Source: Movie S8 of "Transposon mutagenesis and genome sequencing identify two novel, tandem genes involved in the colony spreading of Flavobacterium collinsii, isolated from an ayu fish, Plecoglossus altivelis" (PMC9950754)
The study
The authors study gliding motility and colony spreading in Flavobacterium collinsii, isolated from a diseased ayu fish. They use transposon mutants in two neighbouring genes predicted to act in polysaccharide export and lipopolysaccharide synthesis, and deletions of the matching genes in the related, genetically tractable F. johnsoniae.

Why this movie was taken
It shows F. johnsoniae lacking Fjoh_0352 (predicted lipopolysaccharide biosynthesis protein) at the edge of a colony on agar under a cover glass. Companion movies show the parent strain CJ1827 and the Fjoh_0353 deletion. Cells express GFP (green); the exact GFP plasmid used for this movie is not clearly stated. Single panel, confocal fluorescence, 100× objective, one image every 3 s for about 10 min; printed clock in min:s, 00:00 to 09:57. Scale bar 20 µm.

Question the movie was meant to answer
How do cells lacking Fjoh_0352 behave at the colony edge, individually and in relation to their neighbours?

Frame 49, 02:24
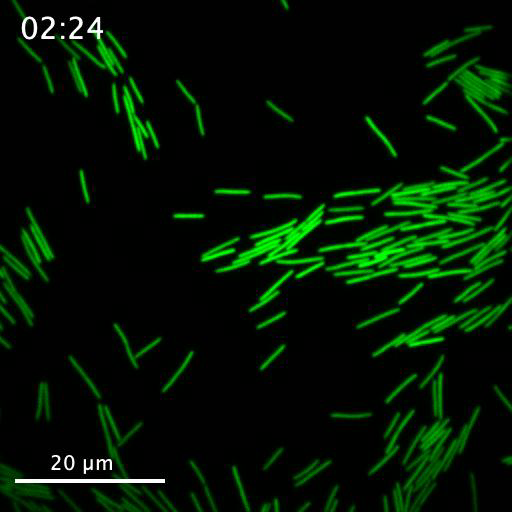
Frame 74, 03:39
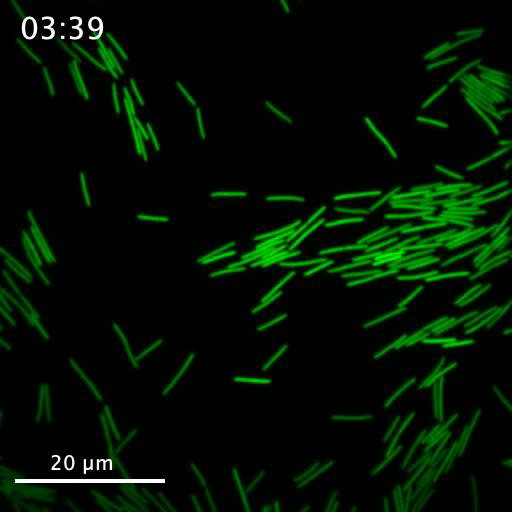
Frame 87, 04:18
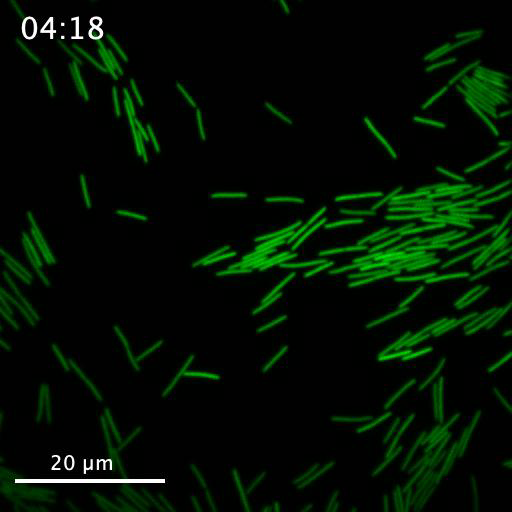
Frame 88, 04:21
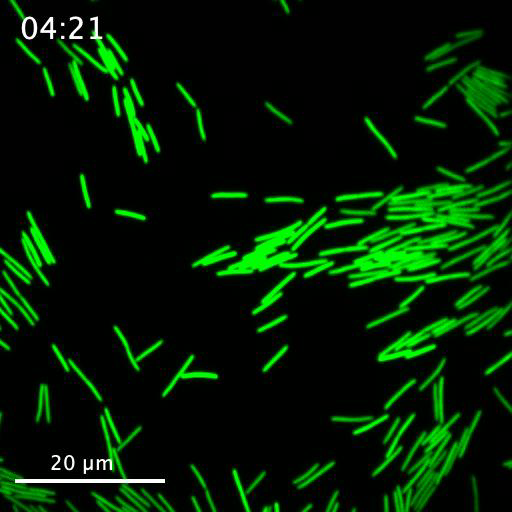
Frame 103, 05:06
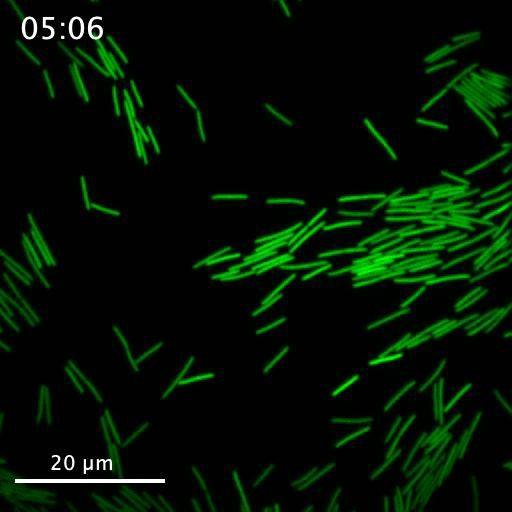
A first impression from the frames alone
Cells that enter the imaged field glide fast, then slow, while most residents hardly move: possible light-dose or zone effect on gliding. Seen: most cells present at 00:00 stay nearly still for ten minutes, and most long runs belong to cells that came in from outside. By the earlier measurements several arrivals slow after entry: the fast cell from about 0.57 to 0.3 to 0.17 µm/s, a raft-flank cell from about 0.6 to 0.35 to near zero, the one that left the raft from 0.24 to 0.09, and the late fan rod from 0.39 to 0.15-0.3. Established: gliding is powered by the proton motive force, and strong blue excitation can damage bacterial energetics. Inference: repeated excitation may progressively stop cells, so the quiet majority may be partly made by imaging. Drier or stickier agar at the edge, or normal intermittency, would also fit. The resident rod that left the stream and late restarts on bare agar count against a simple version.

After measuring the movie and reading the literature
Newcomer gliding cells slow; cause not shown
Bacteria that glide into view slow down (7 of 7 followed for a minute), but most cells already there are still from the first half minute, so the contrast can arise simply because only moving cells can enter; whether light also slows them was not testable here.

What cannot be tested comes first: the paper's movies contain no unlit field and no change of light dose, so the cause of slowing stays open.

Flavobacterium cells glide in runs with pauses. In this movie of cells lacking Fjoh_0352 the reader saw arrivals run fast and then slow while residents hardly moved. Both parts are seen. In 7 of 7 entrants followed for at least a minute the last speed is below the first, although 3 of the 7 speed up again in between (runs visible). In the first 30 s, 84 of 99 tracked residents are below 0.02 µm/s, and 94 of 100 cell footprints stay occupied; the same footprint test finds 26 of 66 vacated in the Fjoh_0353 deletion.

That the movie's own light made this majority quiet is unlikely: it is quiet after about one second of summed exposure. Focusing light beforehand was not recorded. An entrant must be moving to enter, so comparing entrants with all residents builds in a difference. That is my main explanation for the contrast, by inference.

The slowing itself is less clear. Stops are seen at the raft tip and beside resident rods, and they come after very different times, about 90 s in one cell and 300 s in a resident; two cells move again. Cells caught moving were about equally slow 30 s before and after (n=16). These fit intermittency, obstacles or a bare-agar zone better than a fixed light dose.

Several measurements point the other way. Residents' moving windows fall from 9 of 250 to 7 of 539 (p=0.053) here and from 21 of 74 to 9 of 97 (p=0.002) in the Fjoh_0353 movie, though movers are also lost from tracking. At 60 s, 6 of 7 cells here are slower after than before, and at 90 s in the Fjoh_0353 movie slowing is one-way (n=11). Several newcomers are brighter than residents nearby, as bleaching would give, but one is not. The parent's unchanged flow is a weak control because fresh cells keep arriving and its long tracks also slow.

The source paper already reports mostly still cells and a few advancing cells interrupted by immobile ones. Its Fig. S3 picture could not be opened. Known work shows bacterial growth arrest by shorter-wavelength imaging light and dependence of gliding on the proton gradient. What is left is slowing in seven entrants, cause unknown: a caution about comparing arrivals with residents more than a finding.

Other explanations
1. Zone effect (bare or drier agar), about 50% as a contributor. For: F1 and L2 slow smoothly on bare agar; young S9 tracks are slower at smaller x (0.125 at x 300-400, 0.06 at x 100-200). Against: F2 stops at the raft. Wetness untested.
2. Light dose as a material cause of slowing, about 18%; as maker of this movie's quiet majority, about 5%. For: the falls in resident motion and the one-way slowing listed above; older S9 tracks are slower at the same x; 4 of 5 measured newcomers with enough neighbours not counting B1's corner-free reading (F1, L1, F3, L2, U1 at about 1.3-2.1 times nearby residents, first partial L2 reading 1.06) suggest bleaching, while B1 (0.6-1.3) and the moving stream resident (about 1.0) do not exceed neighbours. Against: quiet from the start, no common stopping dose, restarts. Track age is confounded because stopped cells accumulate and tracks break.
3. Exposure before the movie (focusing), about 5%: untested.
4. Tracking or drift artefact, under 3%: the kymographs show the runs directly.
The parent is a weak control: S7 patch speed is 0.058, 0.077, 0.048, 0.056, 0.081, but fresh cells keep arriving, its long tracks slow with age (mean 0.053 to 0.030 in 22, 0.022 in 11), and 32% of 34 cells tracked at least 150 s stay above 0.05 µm/s.

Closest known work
Nearest: PMC9950754 (source, opened by passages): same still majority and same interruption of advancing cells; left as new is only the slowing after entry in 7 entrants, cause unknown.
PMC7193368 (opened by passages): blue 445 nm imaging, 100 ms every 10 s, stops B. subtilis growth in about 3 min, while 514 nm is tolerated; also E. coli and C. crescentus. Growth, not gliding; 490-510 nm lies between.
PMC8986121 (opened by passages): F. johnsoniae gliding, about 1.7 µm/s on glass, stops quickly and reversibly on proton-gradient collapse; no light test seen.
PMC7918930 (opened by passages): GFP F. johnsoniae at colony edges; wild-type clusters advance, delta-sprB cells static; other mutant, 30 s intervals.
PMC7302705 (opened by passages): mentions blue-light harm; no gliding.
PMC8718804 (not opened): light and motility of a mammalian cell line.

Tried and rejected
First segmentation masked saturated pixels as text; redone. Track 106 joins a still object to B1, so its 'restart' is false. Bleaching from absolute resident brightness gave no clear trend. Automatic border entry found only 1 entrant in the main movie, so hand-seeded kymographs were used. The S7 drift estimate probably includes cell flow, so raw coordinates were used there. My first draft said resident motion changes little and relied on the parent as a light control; the counts in checks do not allow either, and both were withdrawn.

